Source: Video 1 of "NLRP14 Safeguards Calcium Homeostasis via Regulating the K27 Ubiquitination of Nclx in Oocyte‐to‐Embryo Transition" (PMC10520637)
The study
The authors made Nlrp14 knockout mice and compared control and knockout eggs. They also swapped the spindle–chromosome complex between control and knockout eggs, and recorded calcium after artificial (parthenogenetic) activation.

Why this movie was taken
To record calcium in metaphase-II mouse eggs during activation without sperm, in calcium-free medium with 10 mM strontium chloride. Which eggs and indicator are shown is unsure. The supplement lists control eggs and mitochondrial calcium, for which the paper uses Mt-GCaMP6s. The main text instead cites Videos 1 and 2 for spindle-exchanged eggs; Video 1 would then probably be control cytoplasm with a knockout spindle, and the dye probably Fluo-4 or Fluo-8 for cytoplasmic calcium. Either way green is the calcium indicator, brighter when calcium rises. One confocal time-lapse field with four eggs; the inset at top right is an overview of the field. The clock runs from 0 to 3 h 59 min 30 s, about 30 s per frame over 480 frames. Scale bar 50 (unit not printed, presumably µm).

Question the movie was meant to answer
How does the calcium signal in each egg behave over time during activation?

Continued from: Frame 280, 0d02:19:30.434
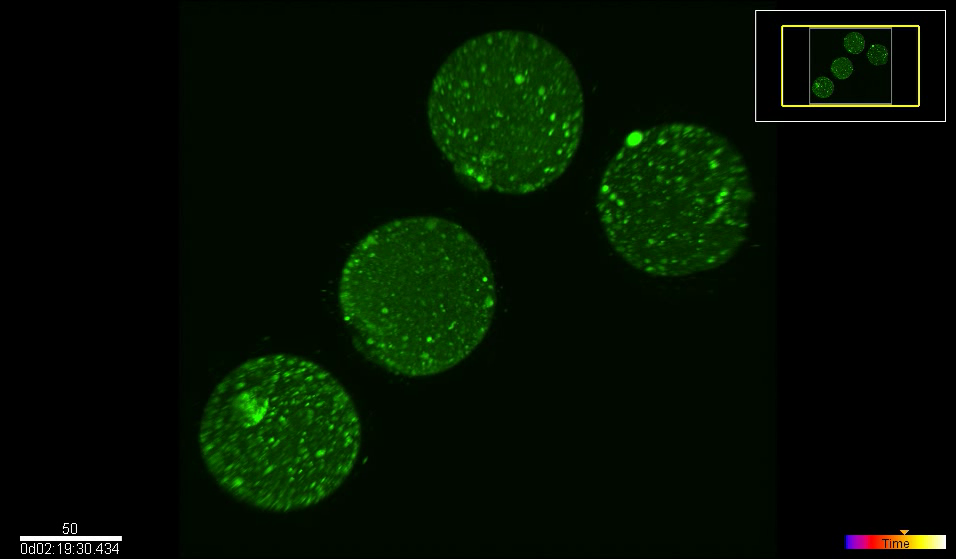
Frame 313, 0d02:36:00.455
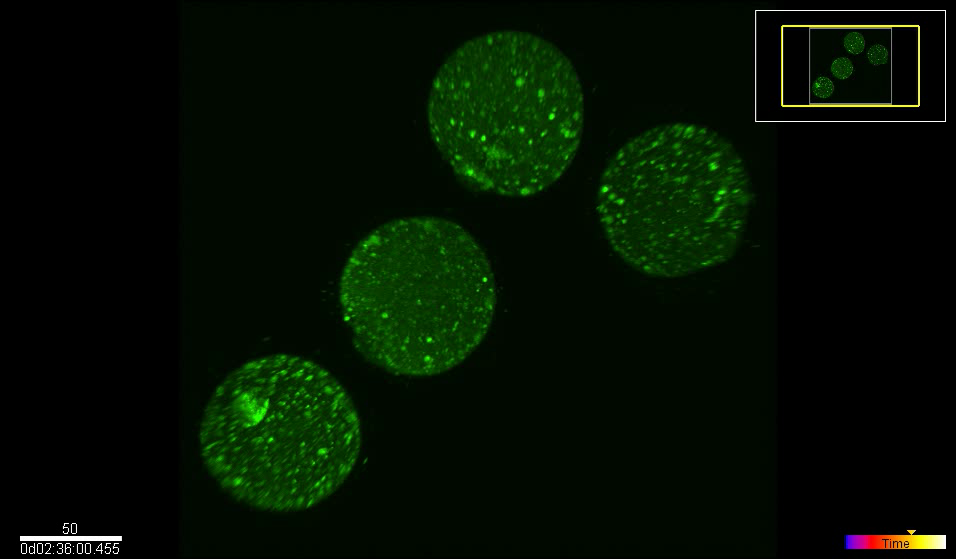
The dimmest egg abruptly loses its large marginal body: it is intensely bright through 2:31:30 and gone by 2:32:00, within one 30 s step, while the nearby smaller bodies hold position. Rotation or a focus change would probably have displaced its neighbours too. The body may instead have been a separate membrane-bound compartment, such as a fragment or degenerating first polar body, that burst and lost its indicator, or simply detached; its earlier drift to the margin may then have been movement along the egg surface. The egg's cytoplasm does not brighten, so this is not a calcium release.

No egg shows a whole-cell rise during these 16 minutes; all four baselines only sink slowly. The quiet is not yet unusual for the dimmest egg and the outer egg of the brighter pair, 19–20 min after their last releases. The inner egg has waited about 30 min, and the egg beside the dimmest one about 33 min, its longest so far. In that egg a diffuse cluster becomes more distinct near the bulge, perhaps through slow rotation or organelle regrouping. No second polar body is evident.

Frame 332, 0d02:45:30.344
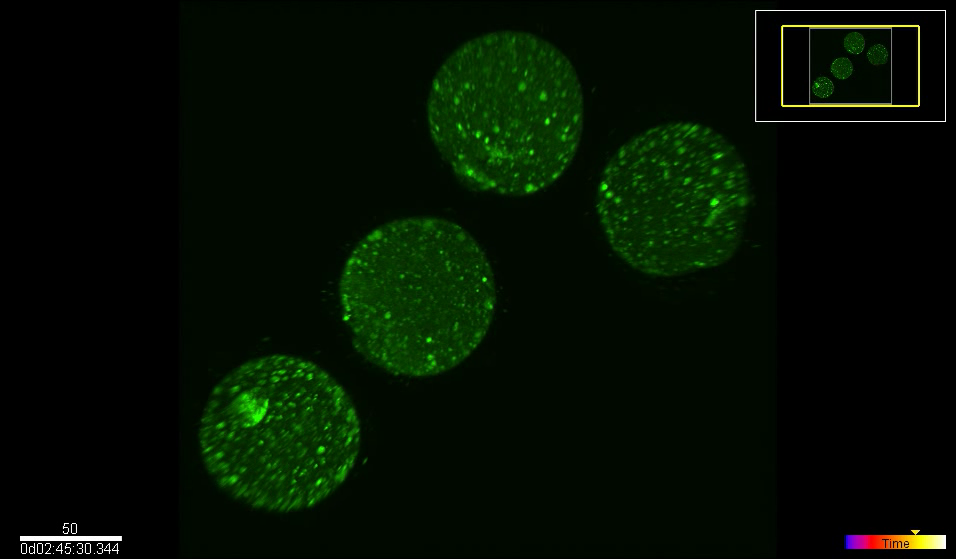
Both eggs of the brighter pair release calcium almost together. The outer egg brightens throughout its cytoplasm at 2:36:30, slopes down and is near baseline by about 2:40, while its puncta and compact cluster stay in place. The inner egg brightens at 2:37:00 and is also cleared by about 2:40. The outer egg keeps its rhythm of 20–21 min, but the inner one has waited 31 min, its longest gap. They have rarely fired together before, so the coincidence is probably chance and not coupling. IP3 receptors can evidently still open together and SERCA can still refill the ER after more than two and a half hours without external calcium.

The dimmest egg stays low 28 min after its last release, which fits its lengthened gaps. Part of its margin has gradually flattened, next to a smooth, puncta-poor patch of cytoplasm; cortical tension over the spindle could do this, but so could slow contraction. The egg beside it shows no rise, and its marginal bulge and nearby cluster persist. No second polar body is evident in any egg.

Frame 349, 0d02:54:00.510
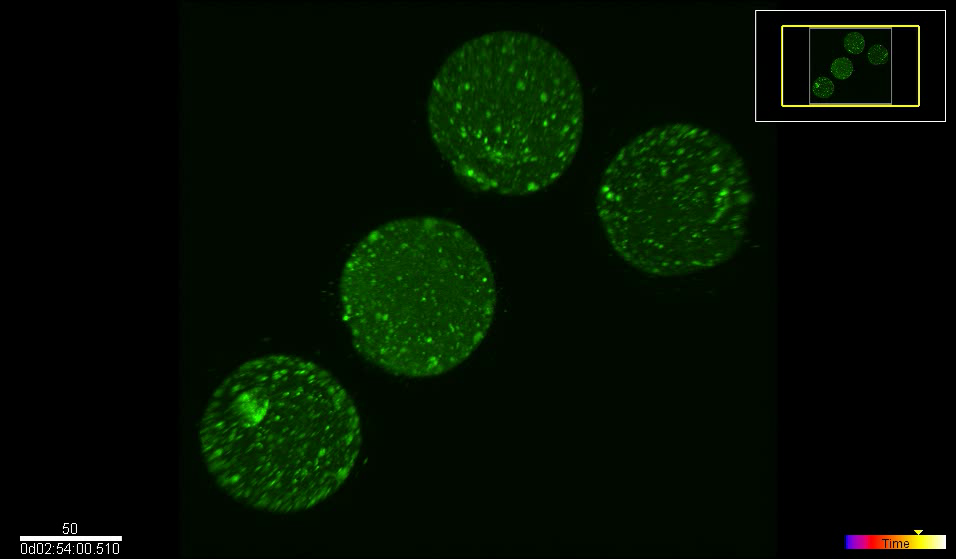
The dimmest egg releases calcium again, so losing its large marginal body near 2:32 did not impair its release machinery, which fits loss of a separate compartment and not damage to the egg itself. Its diffuse signal lifts by nearly half across the whole cytoplasm at 2:46:00, slopes down and drops to near baseline by about 2:48:30, while its puncta hold position. This fits IP3 receptors opening together, then pumping, probably by SERCA. The gap is 29 min, after earlier ones of roughly 20, 25 and 33, so the slowing seems to have levelled off instead of progressing towards store exhaustion.

The inner egg of the brighter pair stays low until 2:53:30, then brightens throughout at 2:54:00, the start of its own release. That is 17 min after its last, about half its previous gap, so its rhythm remains irregular. Its outer partner stays quiet, as its roughly 20 min rhythm predicts. The egg beside the dimmest one has now been silent for over 50 min, more than twice any earlier gap apart from its 26 min one. No second polar body is evident.

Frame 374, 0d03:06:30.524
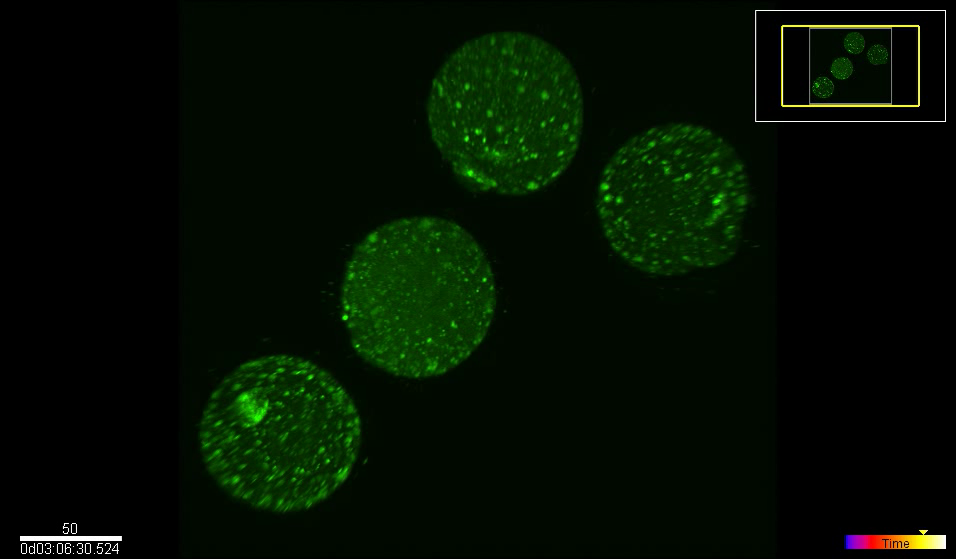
The inner egg of the brighter pair completes the calcium release it had begun at 2:54:00. Its diffuse signal is near baseline by about 2:57:30 and stays low, while its puncta largely hold position, until the whole cytoplasm brightens again at 3:06:30. IP3 receptors closing and SERCA refilling the ER would explain the decline, and a new release after only 12.5 min shows that this egg can still refill and re-prime quickly after three hours without external calcium.

Its outer partner was due near 2:57 but stays flat, so it has missed a cycle that it had kept to within 15–24 min until now. The egg beside the dimmest one also stays silent, now for more than an hour. The dimmest egg stays low, within its roughly 30 min gap. Its flattened margin becomes slightly indented by 3:06:30, possibly through cortical contraction or rotation. No second polar body is evident.

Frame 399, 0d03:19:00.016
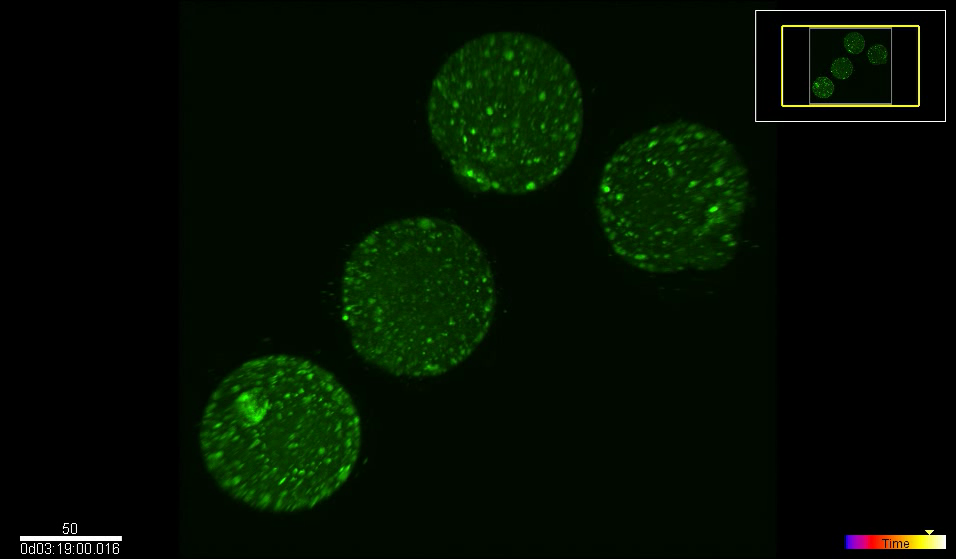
The egg beside the dimmest one releases calcium again at 3:13:30, its first since 2:02:30. Its whole cytoplasm brightens by about a sixth and returns by about 3:17:00, as large a fractional rise as its earlier ones. A silence of 71 min therefore did not mean that its stores were empty or its IP3 receptors lost; it more likely stayed below the release threshold. Its marginal bulge again hardly brightens. The inner egg of the brighter pair clears its 3:06:30 release by 3:09:00 and then stays low.

The outer egg stays low until 3:18:30 and brightens throughout at 3:19:00, with puncta and compact cluster in place. About 42 min separate this from its 2:36:30 release, with nothing in between, so it skipped the release due near 2:57.

The dimmest egg remains low, 33 min after its last release. Its indentation deepens, setting off a broad marginal lobe. This could be early second polar-body formation or cortical contraction, but no separated body is visible.

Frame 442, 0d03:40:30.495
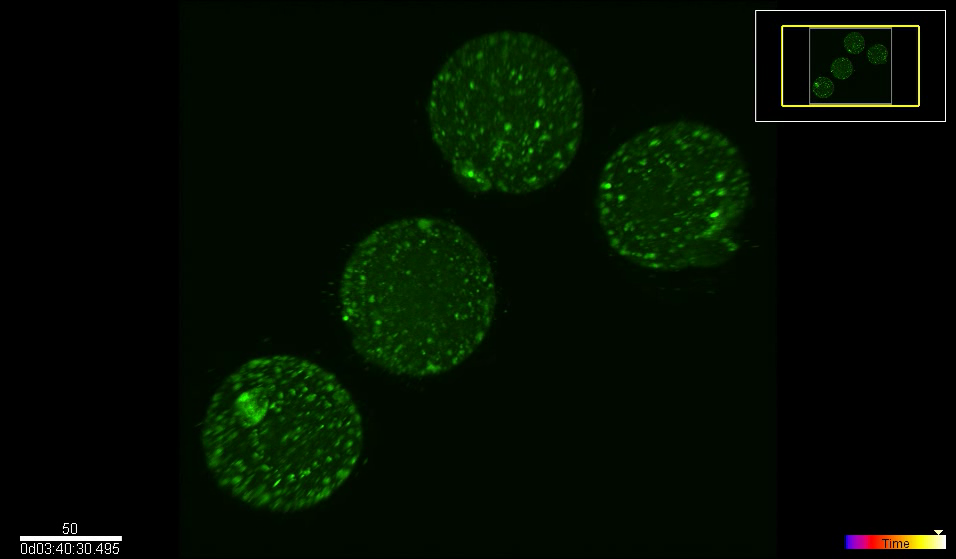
The eggs keep releasing calcium, while the dimmest one changes shape. The outer egg of the brighter pair clears its 3:19:00 release slowly: its signal takes about 5 min to return, against about 3.5 min for its previous release. Slower pumping or longer IP3-receptor opening could explain this. The egg beside the dimmest one fires at 3:29:00, only 15.5 min after its last release, and the inner egg of the pair at 3:34:00, after 27.5 min. The dimmest egg shows no release at all, now 54 min after its last, so it has skipped a cycle.

The cleft behind the dimmest egg's marginal lobe sharpens, leaving a lobe some 25 µm wide of smooth, puncta-poor cytoplasm beyond a row of bright bodies. The slow, one-way progress favours second polar-body extrusion over passing cortical contraction. In other work strontium-activated eggs first push out a cortical cap, furrow on one side, then furrow on both sides (PMC3179692), and this one-sided cleft resembles that sequence. The lobe remains joined to the egg, however, and without labelled chromosomes, fragmentation remains possible. No other egg shows a separated new body.

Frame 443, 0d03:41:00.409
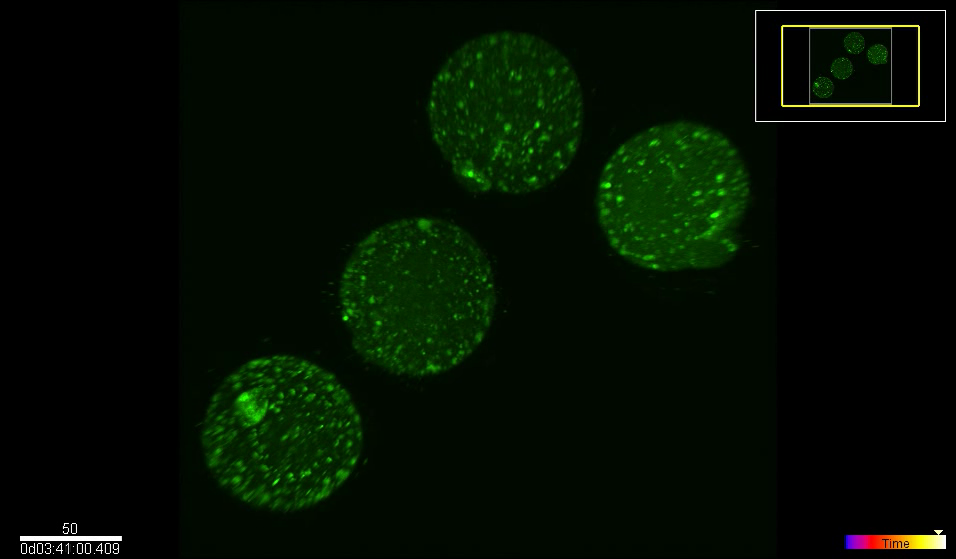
The dimmest egg releases calcium again: its diffuse signal lifts by about 40% across the whole cytoplasm within one 30 s step, while its bright bodies stay in place and the other three eggs do not change. Strontium-sensitised IP3 receptors opening together would explain this, so its oscillation had not stopped and its ER still holds releasable calcium after 3 h 40 min without an external supply. The last release was 55 min ago with none in between, so a cycle expected near 3:17 was skipped while the lobe was forming. Whether the two are linked cannot be told from one egg.

The marginal lobe brightens in the same step and by the same amount as the egg body, so it probably still shares cytoplasm with the egg, although a newly separated lobe with its own ER could also respond. The cleft has not visibly deepened, so polar-body extrusion remains probable but incomplete. Because the puncta-poor cytoplasm brightens at least as much as the puncta, a cytoplasmic dye such as Fluo-4 or Fluo-8 fits better than a mitochondrial reporter.

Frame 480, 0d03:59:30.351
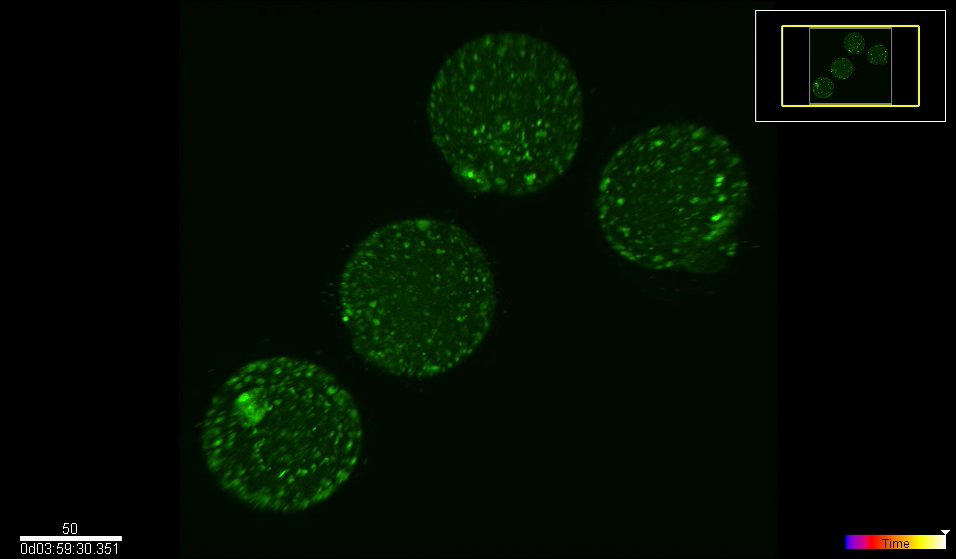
The dimmest egg clears its latest calcium release: its diffuse signal slopes down, drops abruptly at about 3:43:30 and stays low through 3:59:30, presumably through SERCA re-uptake. The lobe falls in the same step as the egg body, which again suggests shared cytoplasm. The outer egg of the brighter pair fires at 3:49:30 and takes until about 3:54 to clear, about 30 min after its last release, so its cycle has lengthened and its transients have broadened. Its inner neighbour fires at 3:52:00, 18 min after its last release, and is down by about 3:56. The egg beside the dimmest one shows no further rise. All four eggs have thus released calcium repeatedly and out of step over four hours without external calcium.

The dimmest egg's lobe persists, dim and puncta-poor, without visibly separating, so second polar-body extrusion remains probable but unproven. In the outer egg, puncta partly ring a central zone that still brightens with the egg's calcium, so it is not closed to the indicator. Organelle rearrangement is likely, but without labelled DNA this zone cannot be called a pronucleus.

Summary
Strontium appears to replace the sperm signal in these eggs. It probably sensitises IP3 receptors, as shown in other work (PMC7846092), so that the ER releases calcium in bursts. SERCA then refills the store, and mitochondria may take up part of the calcium. In other work, such rises activate CaMKII, remove EMI2 and end metaphase-II arrest.

All four eggs released calcium repeatedly. The outer egg of the brighter pair fired 11 times, from 0:04:30 to 3:49:30, every 15–24 min until 2:36:30 and then after 42 and 30 min. Its inner neighbour fired 15 times, from 0:00:30 to 3:52:00, at irregular gaps of 9–31 min. The dimmest egg began raised and fired 11 more times, every 8–9 min at first and every 25–33 min after two hours, with a last gap of 55 min (2:46:00 to 3:41:00). The egg beside it also began raised and fired 11 more times, every 7–10 min at first, then fell silent for 71 min before firing at 3:13:30 and 3:29:00. Diffuse baseline signal fell in all four eggs, which bleaching or dye loss could explain. From about 3:06 the dimmest egg formed a marginal lobe, probably an early second polar body, but no separation was seen.

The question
The movie answers this well for timing. Calcium rises in separate, whole-cell transients that start within about 30–60 s, slope down for two or three minutes and then drop, lasting about 2–4 min (up to 5–6 in the outer egg late on). Each egg keeps its own timing, and all four slow down: 23 releases fall in the first hour, counting the two already under way, and 8 in the last. The clearest evidence is the dimmest egg at 0:57:00–1:00:00, 2:16:30–2:19:30 and 3:40:30–3:43:30; the outer egg at 2:36:00–2:40:00; the inner egg at 2:05:30–2:09:00; and the egg beside the dimmest one at 2:02:00–2:05:30. Calibrated amplitude remains unsettled, because baseline fades and strontium may itself bind the indicator. The diffuse, puncta-poor rises favour a cytoplasmic dye over Mt-GCaMP6s, but do not prove it. The paper's Video 2, listed in the supplement as knockout eggs, shows only one slow rise of about 20–50% peaking at roughly 50–70 min and no such transients. Because the identity of both movies is unsure and each is a single field, that contrast cannot yet be assigned to NLRP14.

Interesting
1. Release slowed much more than it weakened. In the dimmest egg the gaps grew from 8 to about 30 min while each rise kept its 3 min length and stayed as large or larger relative to baseline. A higher release threshold or slower priming of IP3 receptors fits better than an emptying store, although a fading, calcium-insensitive background would also inflate the relative rise. Confidence is high for the slowing, low for its cause. An ER calcium sensor, plus restored external calcium, would test it.

2. The dimmest egg's lobe formed during its 55 min silence and rose and fell with the egg at 3:41:00–3:43:30. It may be a second polar body still sharing cytoplasm, or fragmentation. Confidence is moderate for polar-body extrusion. Labelled chromosomes and membrane would separate these, and photobleaching the lobe would test continuity. By contrast, the bulge on the egg beside it hardly brightened with that egg's releases, so it is probably a separate body such as the first polar body.

3. The dimmest egg's bright marginal body vanished between 2:31:30 and 2:32:00, yet the egg released calcium again at 2:46:00. It may have been a degenerating first polar body or a fragment that burst or detached. Confidence is high for the loss, low for its identity. Z-stacks with membrane, DNA and viability dyes would test this.

